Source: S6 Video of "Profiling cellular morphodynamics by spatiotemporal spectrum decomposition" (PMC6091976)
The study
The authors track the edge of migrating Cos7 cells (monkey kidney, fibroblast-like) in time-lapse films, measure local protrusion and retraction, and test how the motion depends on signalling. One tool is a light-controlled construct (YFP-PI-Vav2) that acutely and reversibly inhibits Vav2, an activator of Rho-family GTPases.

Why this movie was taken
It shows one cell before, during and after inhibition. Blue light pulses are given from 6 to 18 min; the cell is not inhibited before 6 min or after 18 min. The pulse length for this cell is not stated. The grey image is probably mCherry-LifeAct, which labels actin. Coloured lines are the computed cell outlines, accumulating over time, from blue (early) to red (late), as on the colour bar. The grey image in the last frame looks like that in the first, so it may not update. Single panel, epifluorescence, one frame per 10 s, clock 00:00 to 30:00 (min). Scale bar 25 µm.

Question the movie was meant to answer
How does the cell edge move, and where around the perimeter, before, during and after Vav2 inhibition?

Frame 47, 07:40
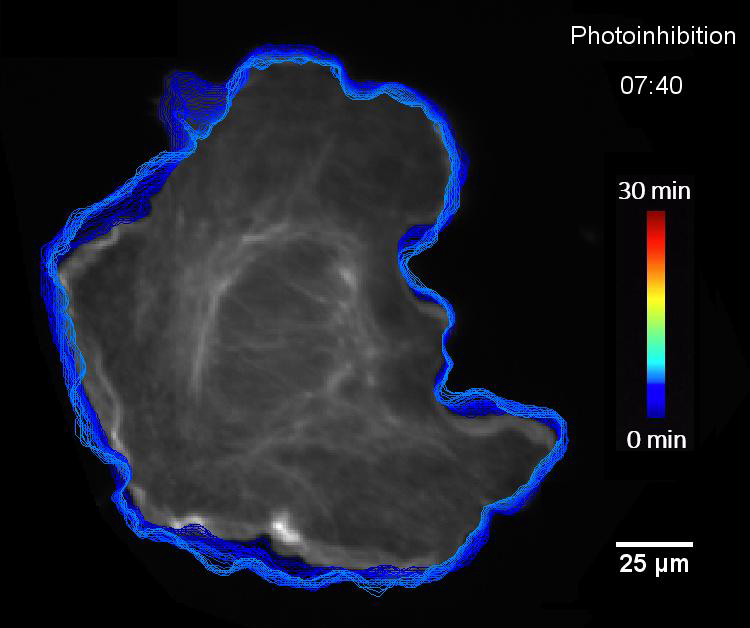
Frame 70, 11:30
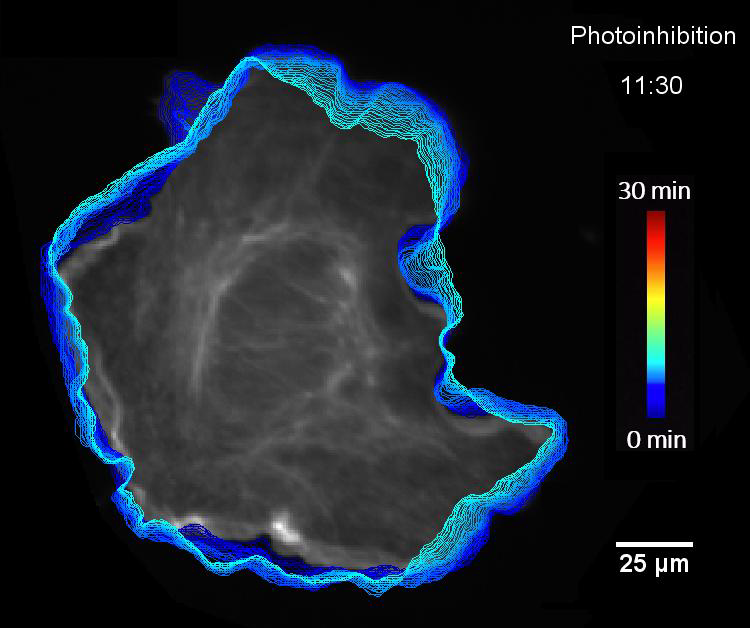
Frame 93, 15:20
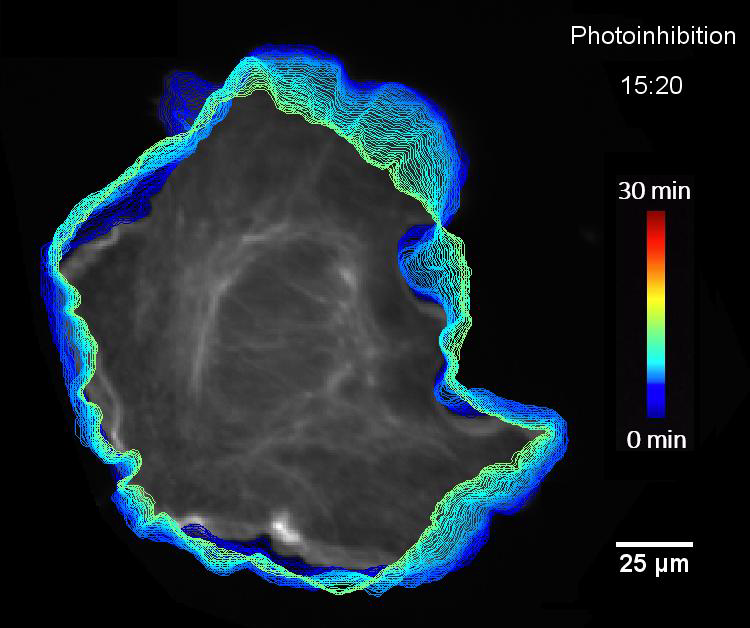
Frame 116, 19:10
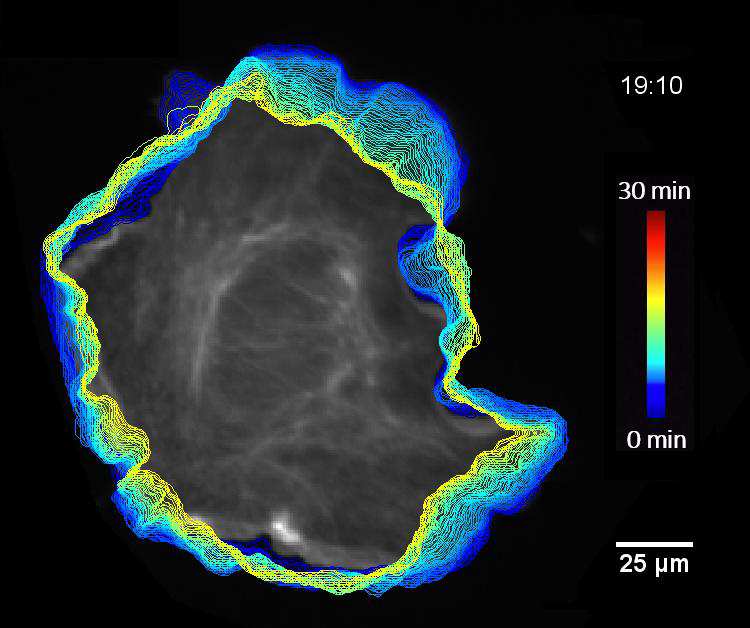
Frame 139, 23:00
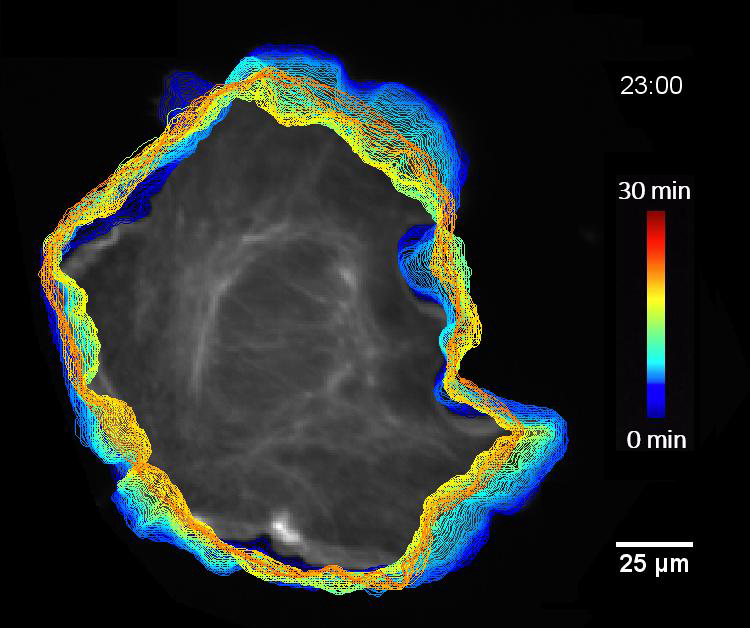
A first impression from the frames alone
A nearly fixed edge node, with motion of opposite sign on its two sides that reverses after Vav2 release. Seen: from about 10:00 to 20:00 the outlines pinch through almost one point. Under light the lobe above it retracts while the notch below advances. After 18:00 both sides swap, so the lobe advances while the filled notch and bulge withdraw, and the node moves outward by only a few micrometres. This is more specific than general trading of edge, because it behaves like a see-saw about one spot whose sign follows the light state. Inference: the node may be a strong adhesion or the end of an actin bundle separating a Vav2-dependent domain from one that is Vav2-independent or suppressed by its neighbour. Against a simple switch, the notch roof was advancing before 06:00 and the filled notch re-extends after 23:00.

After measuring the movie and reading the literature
Cell edge pivots, but not with the light
In one of two cells in which Vav2 was blocked, the edge swung about one nearly motionless spot, with the lobe above pulling in and the notch below filling out, but the swing stopped and began to reverse about three minutes before the block was lifted, so the light did not set its direction.

The first reader saw the cell edge behave like a see-saw about one spot, its direction set by the light. The spot is real in this one cell; the dependence on light is not supported. What would test the cause (an adhesion marker, a Rac1 sensor, repeated light cycles, a light-only control) is not in these movies.

I recovered each new outline; the grey image never updates, so only edge positions are seen. From 7 to 14 min one point on the right moved no more than 0.6 µm while the lobe above drew in by up to 12 µm and the notch below came out by up to 14 µm. Raw pixels agree. Of 3 sign-change points in this cell at that time it was the stillest with the largest swing.

The direction does not follow the light. The notch turns at 14-15 min and loses several micrometres before the light goes off at 18 min; the lobe stops retracting at about 15-16 min. After release the lobe re-advances quickly from about 19 min, but the point moves out by about 4 µm, and from 23 min in the dark the light-phase pattern returns.

Coupling is weaker evidence than it looks. The two sides are anticorrelated (r=-0.78), but 22 of 71 equally spaced arc pairs fall below -0.4, and with a free lag 2 of 54 distant pairs match the node pair. Timing is mixed: notch speed leads by 20-90 s in correlation, yet lobe retraction starts first or together, in some arcs just before the light. I had first written that the notch starts before the main collapse; that is withdrawn.

Best reading (inference, about 55%): a convex lobe collapses, a concave notch fills, and the still point is where they meet. Displacement correlates with concavity only modestly, and in the dark too. Lateral competition (about 25%) and a strong adhesion (about 15%) remain open; Fig 6a shows no evident actin focus there.

It is seen in 1 of 2 inhibited cells; the other barely moves. An uninhibited migrating cell has weaker such points, a quiescent one none. So there is no sign that inhibition is needed.

Fig 6b plots neighbouring retracting and advancing patches at the right time, but the text describes only loss and return of activity. The S4 Fig picture could not be shown. The nearest opened paper, PMC3305346, has stationary edge points over enhanced contact; PMC8942371 has enhanced retraction on Rac1 inhibition. What is left is one notch advancing at about 3 µm/min while Vav2 is inhibited.

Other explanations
(1) Lateral competition, with lobe collapse freeing membrane or actin for the notch (about 25%, raised after the onset test). For: lobe retraction starts first or together, notch advance within about 1 min; strong local anticorrelation. Against: notch speed peaks and turns before the lobe's; equally low lagged correlations occur in 2 of 54 distant pairs; from 18 to 23 min zero-lag r is -0.05.
(2) Strong adhesion or bundle end separating a Vav2-dependent from an independent domain (about 15%). For: drift under 1 µm for 11 min. Against: node moves about 4 µm within 3 min of release; same sign returns in the dark; no distinct focus that I can see in Fig 6a at low resolution. No adhesion marker.
(3) Tracking, drift or overlay artefact (under 5%). Against: seen in raw difference pixels and by contour distance; drift too small.

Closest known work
Nearest opened: PMC3305346. Same: Dictyostelium side curvature peaks stay fixed on the substrate over enhanced contact. Differs: no Vav2 perturbation, no opposite motion about one point in the passages read.
PMC8942371 (opened): local inhibition of Rac1 restricts protrusion and enhances retraction. Same: fits the lobe. Differs: local light, HT1080, no neighbouring advance in the passages read.
PMC7380942 (opened): Rho GTPase waves from front to rear; no fixed node in the passages read.
Abstracts only: PMC3914813 (protrusions travelling along the perimeter); PMC12527913 and PMC10482382 (modes at convex and concave edges). The PI-Vav2 tool paper was not found.
Left as new: one cell in which a concave notch advances beside a collapsing lobe across a still point while Vav2 is inhibited.

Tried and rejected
First report's claim that the notch starts before the main lobe collapse: withdrawn, onset test shows lobe first or together. Lag of 90-120 s as a timing of cause: rejected, it came partly from windows that include release, and depends on arcs. Polar centre (300,220) failed; (270,320) used, but the underside of the lower arm is not star-shaped and was left out. First contour-distance run printed nothing, repeated with fewer time points. S1 is spiky and its first frame mis-seeded, so its windows start at 2 min. Curvature as a full explanation: too weak and not specific. Duplicate frame and drift as causes of the reversal: too small. S2, S4, S5, S8 and S9 not opened.

